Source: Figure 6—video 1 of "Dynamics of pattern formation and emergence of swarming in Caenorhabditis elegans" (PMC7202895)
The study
The authors place thousands of worms near a bacterial lawn on an agar plate, film them under controlled ambient oxygen, and ask how oxygen sensing, worm density and the physical properties of the lawn shape collective behaviour. They combine this with oxygen and speed measurements and a mathematical model.

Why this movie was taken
It is part of the tests on different lawns. Here the animals are the laboratory strain N2 at high density, and the food is a biofilm-forming lawn of the pathogenic bacterium Pseudomonas aeruginosa PA14. In the general protocol, washed worms are added to the plate in a liquid droplet that dries, and the worms then spread. Single-panel greyscale view; no fluorescent marker is stated for this movie. Printed labels give the set ambient oxygen (O2, 21 % in the first and last frames) and a clock, most likely h:min:s, from 00:00:32 to 04:34:01. No scale is given.

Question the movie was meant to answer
How do N2 worms at high density move and distribute themselves over time on and around a PA14 lawn?

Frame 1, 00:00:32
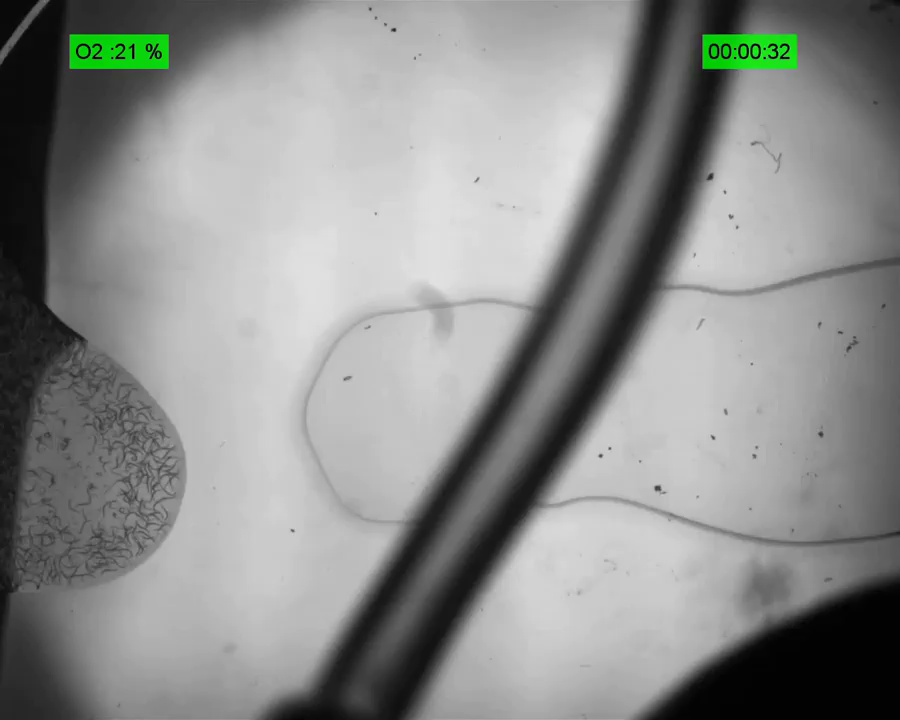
The system pairs thousands of N2 *C. elegans* with a living bacterial lawn whose respiration can lower local oxygen. Worms reach food by crawling with body bends and following bacterial odours. In other work, oxygen-sensing neurons such as URX, using the guanylate cyclases GCY-35 and GCY-36, report oxygen to the circuits that set speed and turning. The highly active NPR-1 receptor of N2 damps this response, so these worms usually slow and feed alone on *E. coli* in 21 % oxygen. At high density, though, worms and bacteria together may deplete oxygen enough to change that behaviour. PA14 adds a biofilm matrix that may resist movement, and it is a pathogen that worms are known first to approach and, after hours of exposure, to avoid. The experiment asks how these influences shape the crowd.

At 32 s under 21 % oxygen, the worms have not yet met the food. They are still held in their loading droplet, probably by surface tension, with many curved bodies packed toward its margin and fewer in its centre. Bare agar separates them from the lawn, whose thicker rim is visible where growth has probably piled up. The lawn interior shows no worm crowd, giving a baseline before colonisation; the tube crossing it hides part of the surface.

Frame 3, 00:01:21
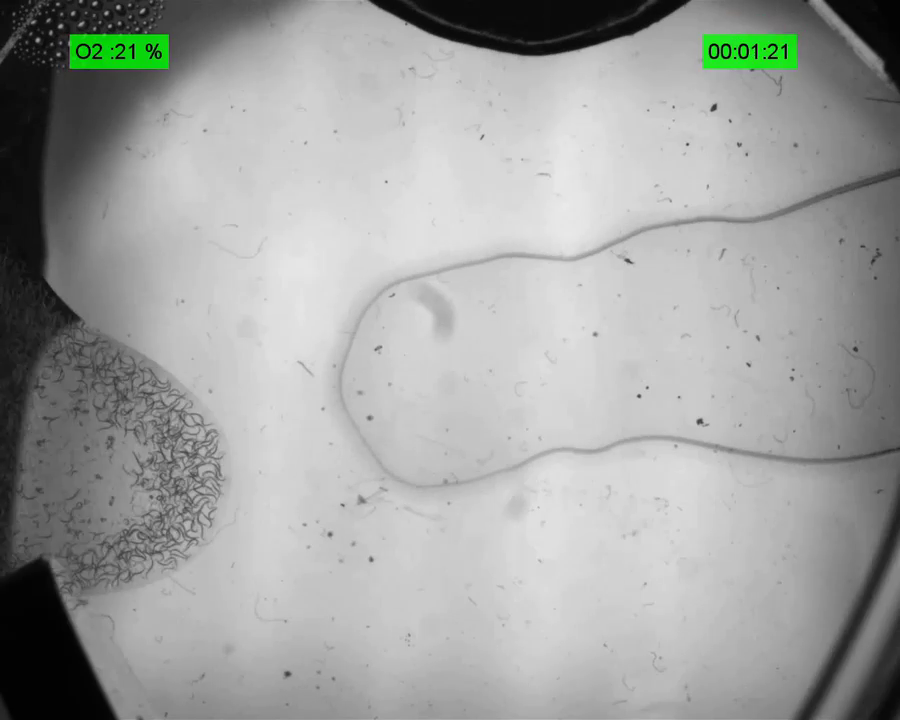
The worms are still waiting at the water's edge. After about 50 seconds more, none has clearly left the loading droplet, and its gap to the PA14 lawn is about the same once the plate's movement is allowed for. Inside, the curved bodies form a dense band along the margin, most heavily on the side facing the food, while the centre stays sparse. In liquid, worms swim by thrashing and gain little directed travel. They need a thin film pressing them to the agar before they can crawl, so surface tension probably sets the delay rather than any choice about food or oxygen. Drying flow toward the edge may help pack them there. Odour sensed by AWA and AWC neurons could add to the lawn-facing bias, but these two frames cannot separate the causes.

With the tube gone, the lawn interior is exposed and holds no crowd, which strengthens the precolonisation baseline.

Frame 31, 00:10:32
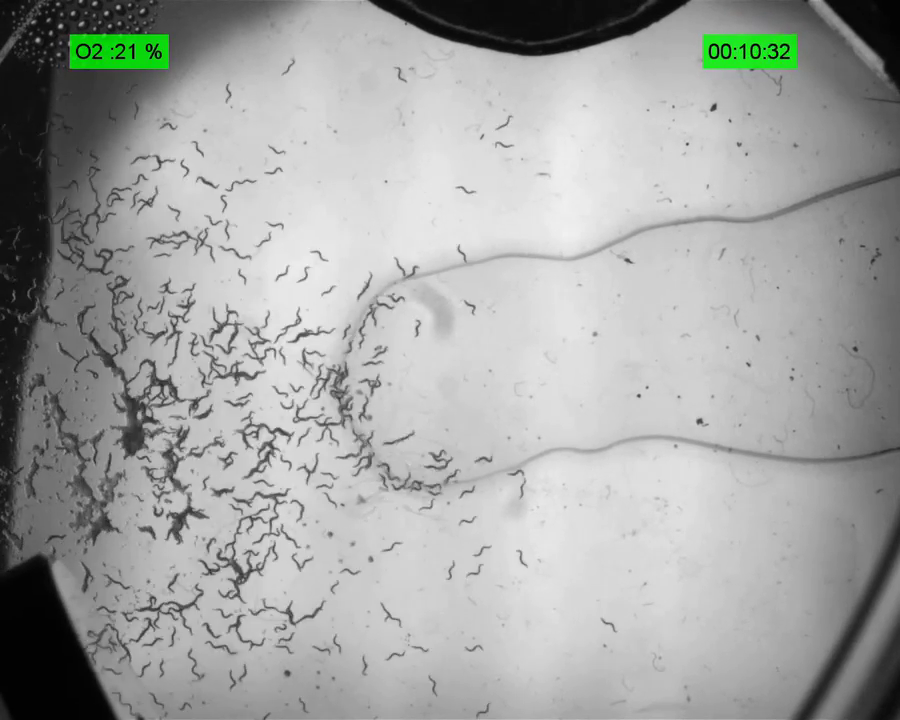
Drying frees the worms to crawl, and the first of them have now reached the food. They stayed confined until about 6 min while the droplet's sparse centre filled. By 7:12 the shrinking liquid had a ragged edge, and by 8:26 it had drawn the worms into thick branching cords, with only a few singles beyond them. These cords are probably capillary bundles rather than social clusters, because within two more minutes most break into single worms bent in crawling waves. This supports surface tension as the cause of the delay.

The freed worms fan out over bare agar in several directions, so odour attraction is not proven. Yet many collect along the near rim of the PA14 lawn, with only a few slightly inside. In other work, N2 slow on meeting bacteria through dopamine neurons that sense their texture. Such slowing, or resistance from the thick rim, could hold arrivals there, but so could their very recent arrival. The deeper lawn remains uncolonised, and some worms are still bundled at the release site.

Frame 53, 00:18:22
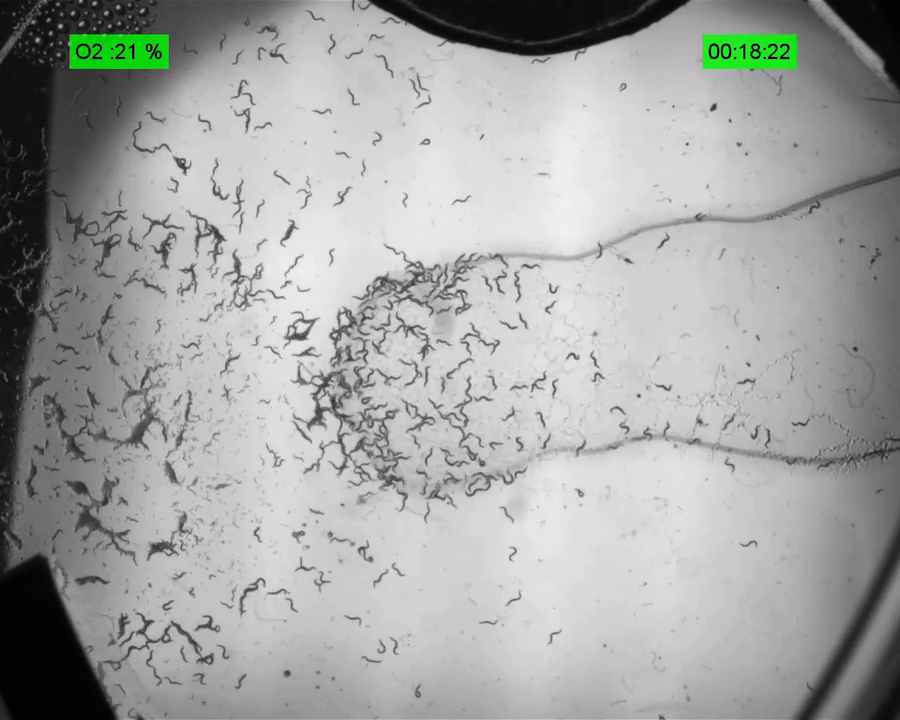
The N2 crowd is now colonising the near end of the PA14 lawn, filling inward from the rim. At 11:50 most arrivals form a band at the edge. By 14:00 many are spreading inside, and by 18:22 curved, mostly single bodies fill this end, thinning toward the deeper lawn. The rim therefore slows or retains worms but does not bar them, which weakens the idea of it as a strong barrier. Continued arrivals, slowing on food and random turning could together produce this gradient; any local oxygen loss cannot be judged here.

A few forerunners travel far ahead, especially along one edge, and winding tracks now mark the lawn beyond the main crowd. Their bodies have probably pressed or smeared the biofilm, so it yields to crawling.

On bare agar, some freed worms gather again into short chains and clumps, some just outside the rim. Residual water films or contact between worms could hold them. Tiny bodies left near the release site may be young larvae or eggs.

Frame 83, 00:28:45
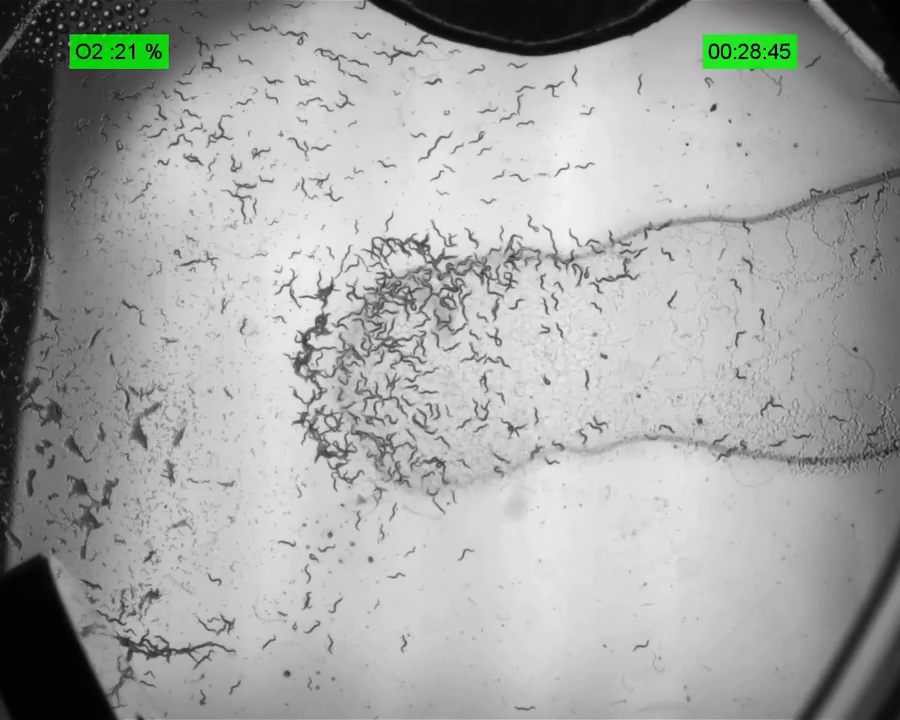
The N2 crowd keeps gathering at the near end of the lawn rather than moving inward as a front. Its recruits now come from the release site, where many clumps on one side have loosened into single worms roaming bare agar, while some dark clumps remain elsewhere. The dense zone spreads along one lawn edge, and the deeper lawn holds only scattered worms. Their denser tracks there show that the biofilm is passable, so the crowd's position probably reflects slowing and turning on food more than a mechanical block.

A second band also builds just outside the near rim. Loose chains at 21:50 become a nearly continuous arc by 25:18, which persists and thickens in places. Because it grows while other clumps disperse, residual water alone explains it less well. Worms may reverse as they lose food cues, be held up by neighbours, or feed on bacteria carried outward. Oxygen-driven or social clustering remains possible, but most worms inside the lawn are still individually distinguishable.

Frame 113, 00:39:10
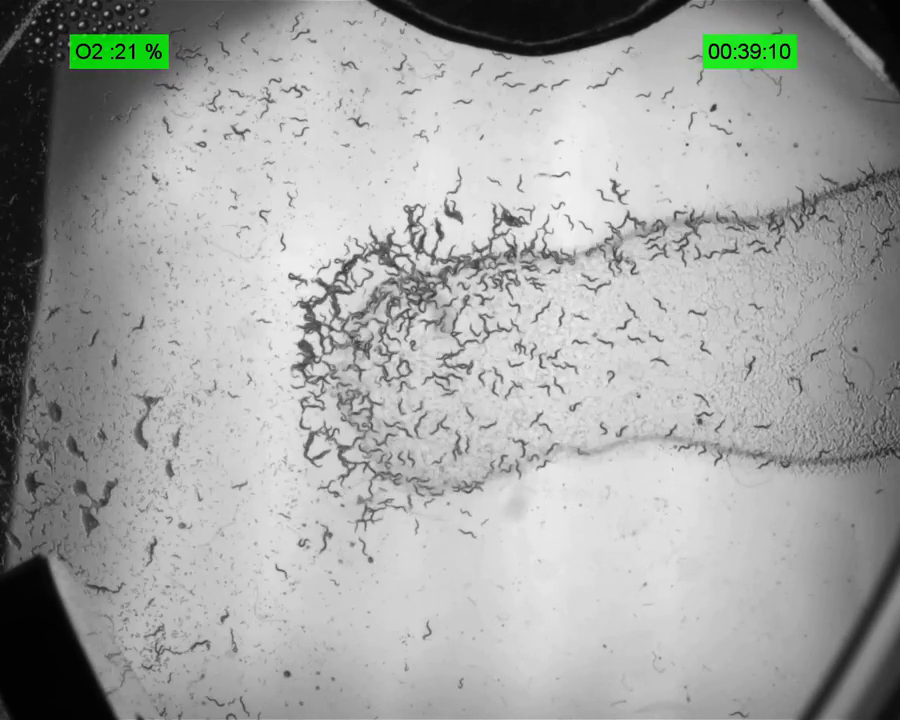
The N2 crowd is now splitting into two states: worms on the PA14 lawn spread out as singles, while those just outside it link into a clumped network. On the food, worms move deeper and further along both edges, especially one rim, and the near end's packing loosens in places. This dispersal without a sharp front fits slow crawling and turning on food, and it argues against the biofilm trapping them. Their tracks increasingly roughen the deeper lawn.

Outside, the arc extends around the near end from about 30 to 33 min, and its strands and knots keep rearranging without dissolving. Its roughly constant distance from the rim suggests a lawn-linked cue, perhaps odour, moisture or diffusing bacterial products. In other work, surface tension alone binds colliding worms into rearranging networks of bundles (PMC6379388). Oxygen-driven aggregation is also possible: in the study's companion movie, *npr-1* worms on PA14 start clumping just outside the lawn within about two minutes of the set oxygen rising from 1 to 21 %. N2 usually damp that response, and local oxygen is not measured here. The last large cord at the release site breaks up by about 33 min, and roaming worms thin out, probably feeding both groups.

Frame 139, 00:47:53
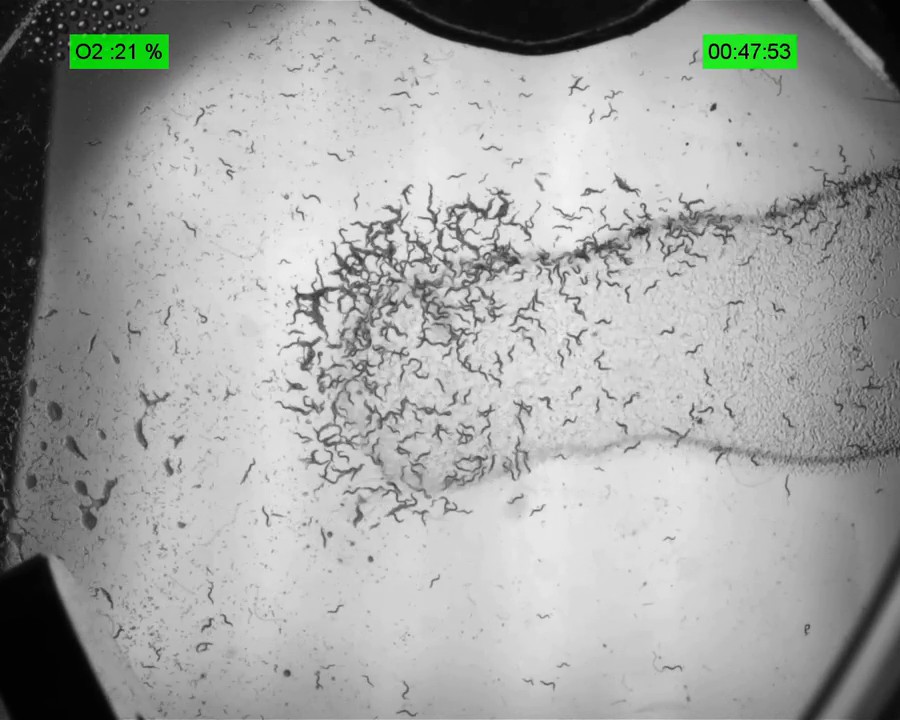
The N2 crowd is blurring the split between clumped worms outside the food and single worms on it. The outer network first tightens into knots on the side facing the release site, around 43 to 44 min. By 47:53 much of it has loosened into short chains and singles, and the gap to the rim has filled in places. This turnover suggests brief contacts, perhaps aided by water films, rather than stable aggregation. Both late arrivals and worms stepping off the food could supply this halo. Pathogen avoidance is known to take hours, so it is a less likely cause so far.

Along one long rim, worms pack into a denser line, probably slowing where bacteria are thickest. Oxygen may also be lower there, but that is not measured. The deeper lawn stays sparse, so inward spread has nearly stalled.

The dark clumps left near the release site keep their shape and place, so they are probably residue or immobile animals rather than active clusters.

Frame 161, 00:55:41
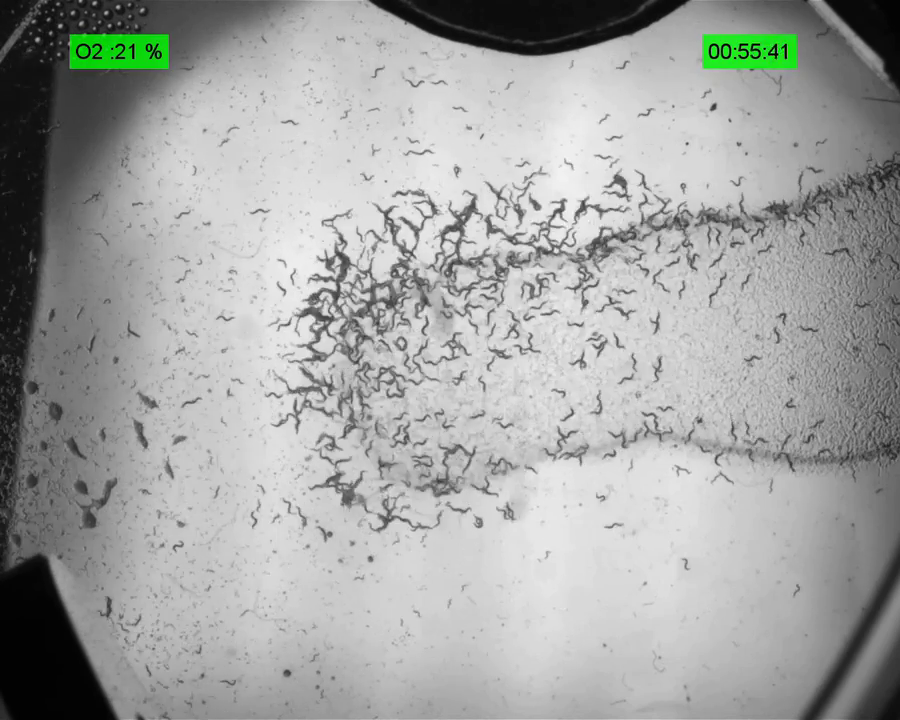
The N2 crowd is shifting toward the lawn's margins, with worms clumping just outside the food while its interior thins. The outer network makes knots at 49 to 50 min, stretches into strands by 53 min, loosens at 54 min and links up again by 55:41. The loosening in my last note was therefore one swing of a continuing turnover, not the network's decline. It now reaches further along the busier long rim, where worms still line the edge.

Inside, the near end stays well populated until about 54 min, then its middle opens and a darker patch that worms had crowded over is exposed, probably thicker biofilm or residue. Worms are probably crossing the rim, but these frames cannot trace individuals. Local food depletion, repeated turning at the edge or early aversion to PA14 could each favour this shift. Oxygen-driven aggregation remains possible, although set oxygen is unchanged and most lawn worms remain single. The deeper lawn is still sparse, despite its passable surface.

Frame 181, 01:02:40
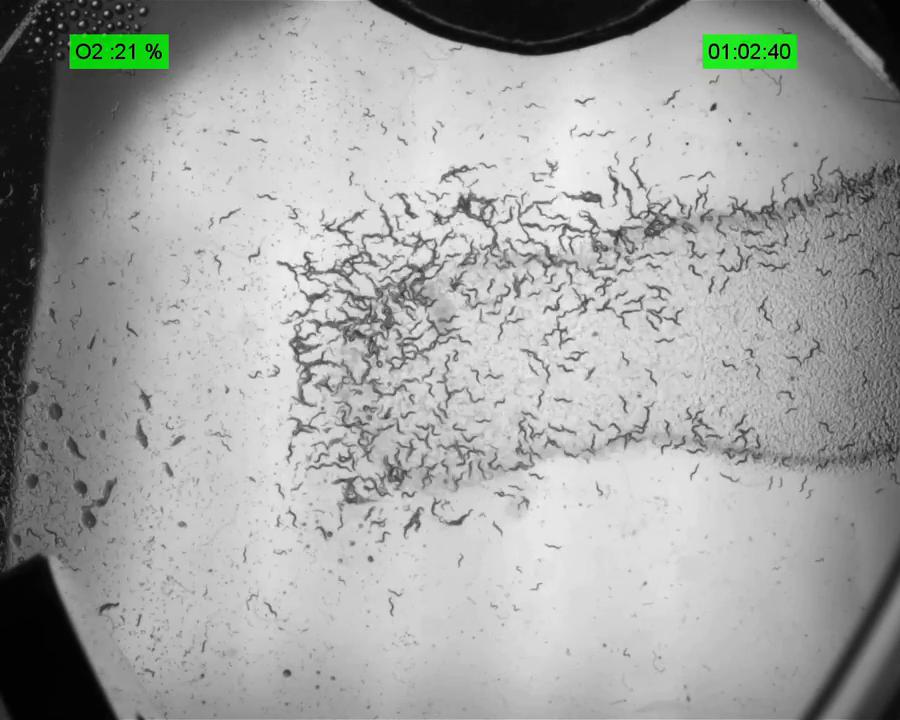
The N2 crowd is redistributing within the near end of the PA14 lawn while more of it leaks inward. Worms tighten into thick knots just outside the near end at 57:00, then loosen into thinner strands by about 59 min. By 1:02:40 many mostly single worms refill the part of the near end toward the quieter long rim, where outside clumps have thinned. That part had largely emptied by 55:41, so this is a local swing; occupancy of the near-end interior as a whole is little changed and stays below its level at 47 min. The clumps beside the busier rim persist and keep rearranging.

Further in, the lawn's middle gains worms between about 55 and 62 min, by roughly a third, so inward spread resumes after stalling. Its deepest part in view is still sparse.

The quick local refilling is hard to explain by food depletion or learned PA14 avoidance, which should build up more steadily. Repeated turning, exit and re-entry fits better, though single worms cannot be traced. The crowd's outer limit at the near end stays fairly sharp, probably because worms turn back where bacterial cues fade. Set oxygen still reads 21 %, so it cannot explain the swing, but local oxygen is unmeasured.

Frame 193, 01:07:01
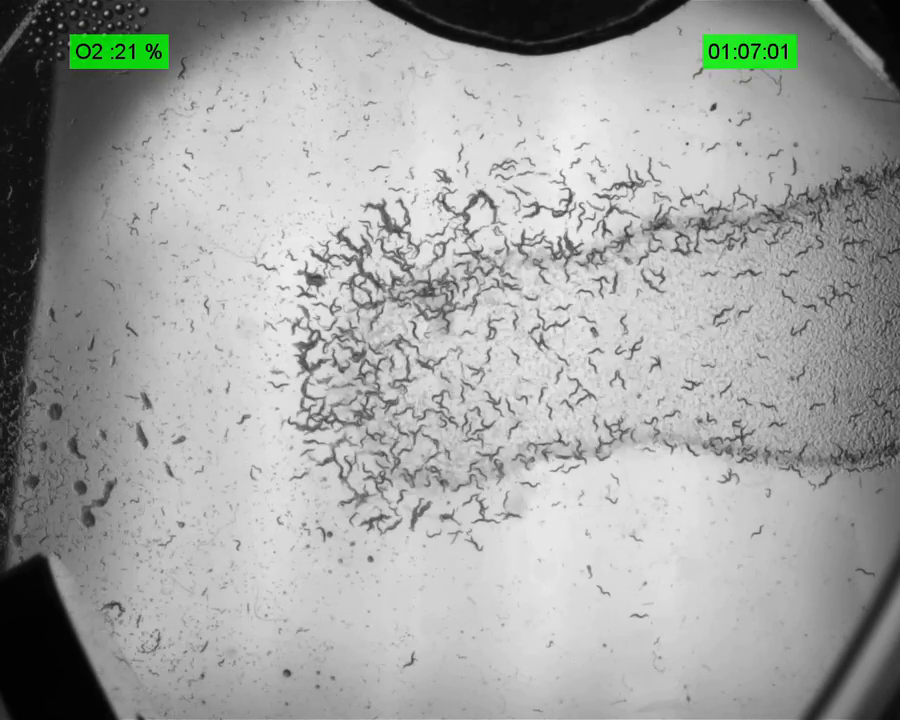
The N2 crowd keeps redistributing within the same territory at the near end of the lawn, without shifting overall. Between about 1:04 and 1:05 the near end's middle thins and worms gather toward its margins. By 1:07 worms fill it again, including the dark patch they had left exposed. This smaller swing, reversed within minutes, again favours repeated local turning and re-entry over progressive PA14 avoidance. The patch draws or slows worms repeatedly, so it is probably thicker bacterial material, though residue remains possible.

Outside the busier rim, one dark knot opens into a loop in nearly the same place, while neighbouring strands form and break. Worms may hold the knot together by body contact and thin water films, with members probably exchanging, but I cannot trace individuals.

Singles are now a little more evenly scattered through the lawn's middle, which suggests slow exploratory leakage inward. Set oxygen is unchanged, and no large, stable aggregate forms on the food.

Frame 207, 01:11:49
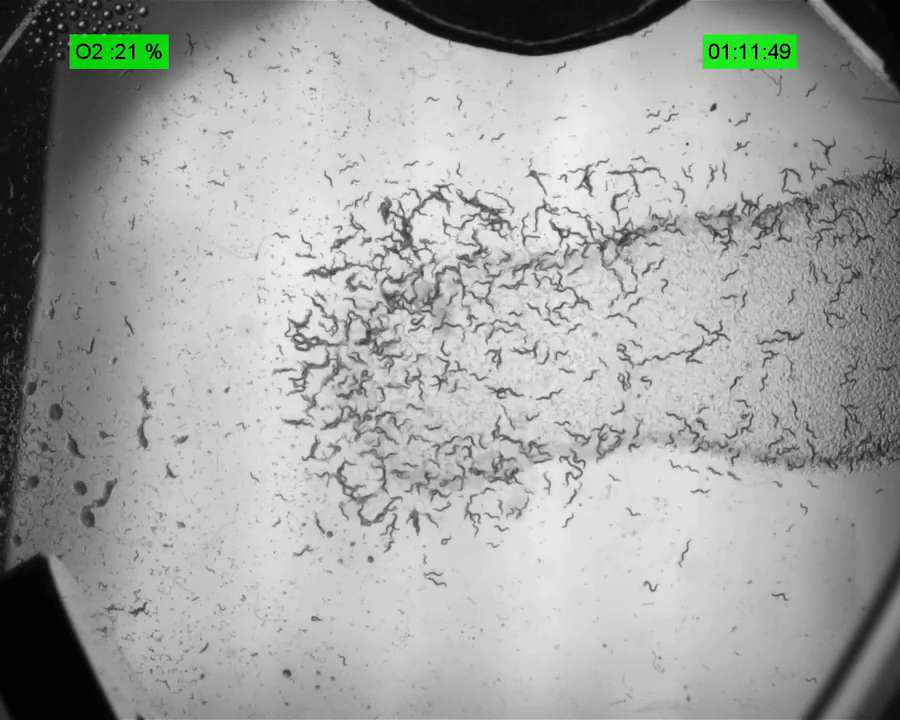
The N2 crowd holds its territory at the near end of the lawn while its contacts turn over within a minute or so. The loop outside the busier rim is gone by 1:07:27, another forms nearby at 1:08:20, and a compact knot present by 1:10:57 is still there at 1:11:49, now joined to strands. Clumps therefore range from brief to somewhat longer-lived, which fits chance contact plus weak adhesion by water films better than a stable aggregate.

On the food, worms partly uncover the dark patch from 1:08 onward, so it does not hold them continuously. Some worms in the lawn's middle now line up in short arcs and end-to-end chains, the longest at 1:11:49. They may be following grooves pressed into the biofilm by earlier worms, or simply meeting by chance; each line is short-lived. This slightly qualifies my picture of purely single worms on the lawn. Set oxygen is unchanged, and neither mass inward spread nor sustained departure appears.

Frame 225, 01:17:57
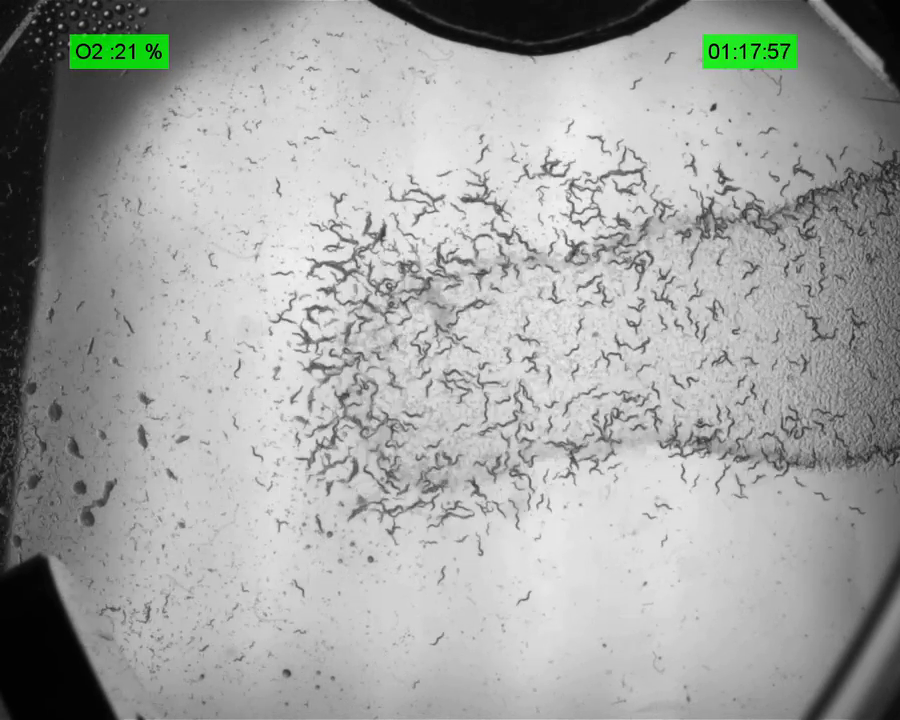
The N2 crowd is shifting its occupancy into the PA14 lawn, and its base at the near end is thinning. Between about 1:07 and 1:15 worms covering the near-end interior fall by roughly a third, while the lawn's middle and deeper parts each gain about a third and the quieter rim fills. A looser ring of worms remains at the near end around a more open centre at 1:17:57. There is still no moving front, so this looks like the slow leakage I suggested earlier, driven by random turning and re-entry. Local grazing could also favour it, since worms that find less food usually travel further, but bacterial density is not measured here.

The long end-to-end chain in the lawn's middle is gone by 1:12:15, so it was a brief encounter, with no lasting shared track. Outside the busier rim, the compact knot becomes an elongated strand by 1:14 and then loosens, while other loops and strands form further along. Continued exchange again fits weak contact and water-film adhesion. Worms still surround the lawn at unchanged set oxygen, so nothing yet shows sustained PA14 avoidance.

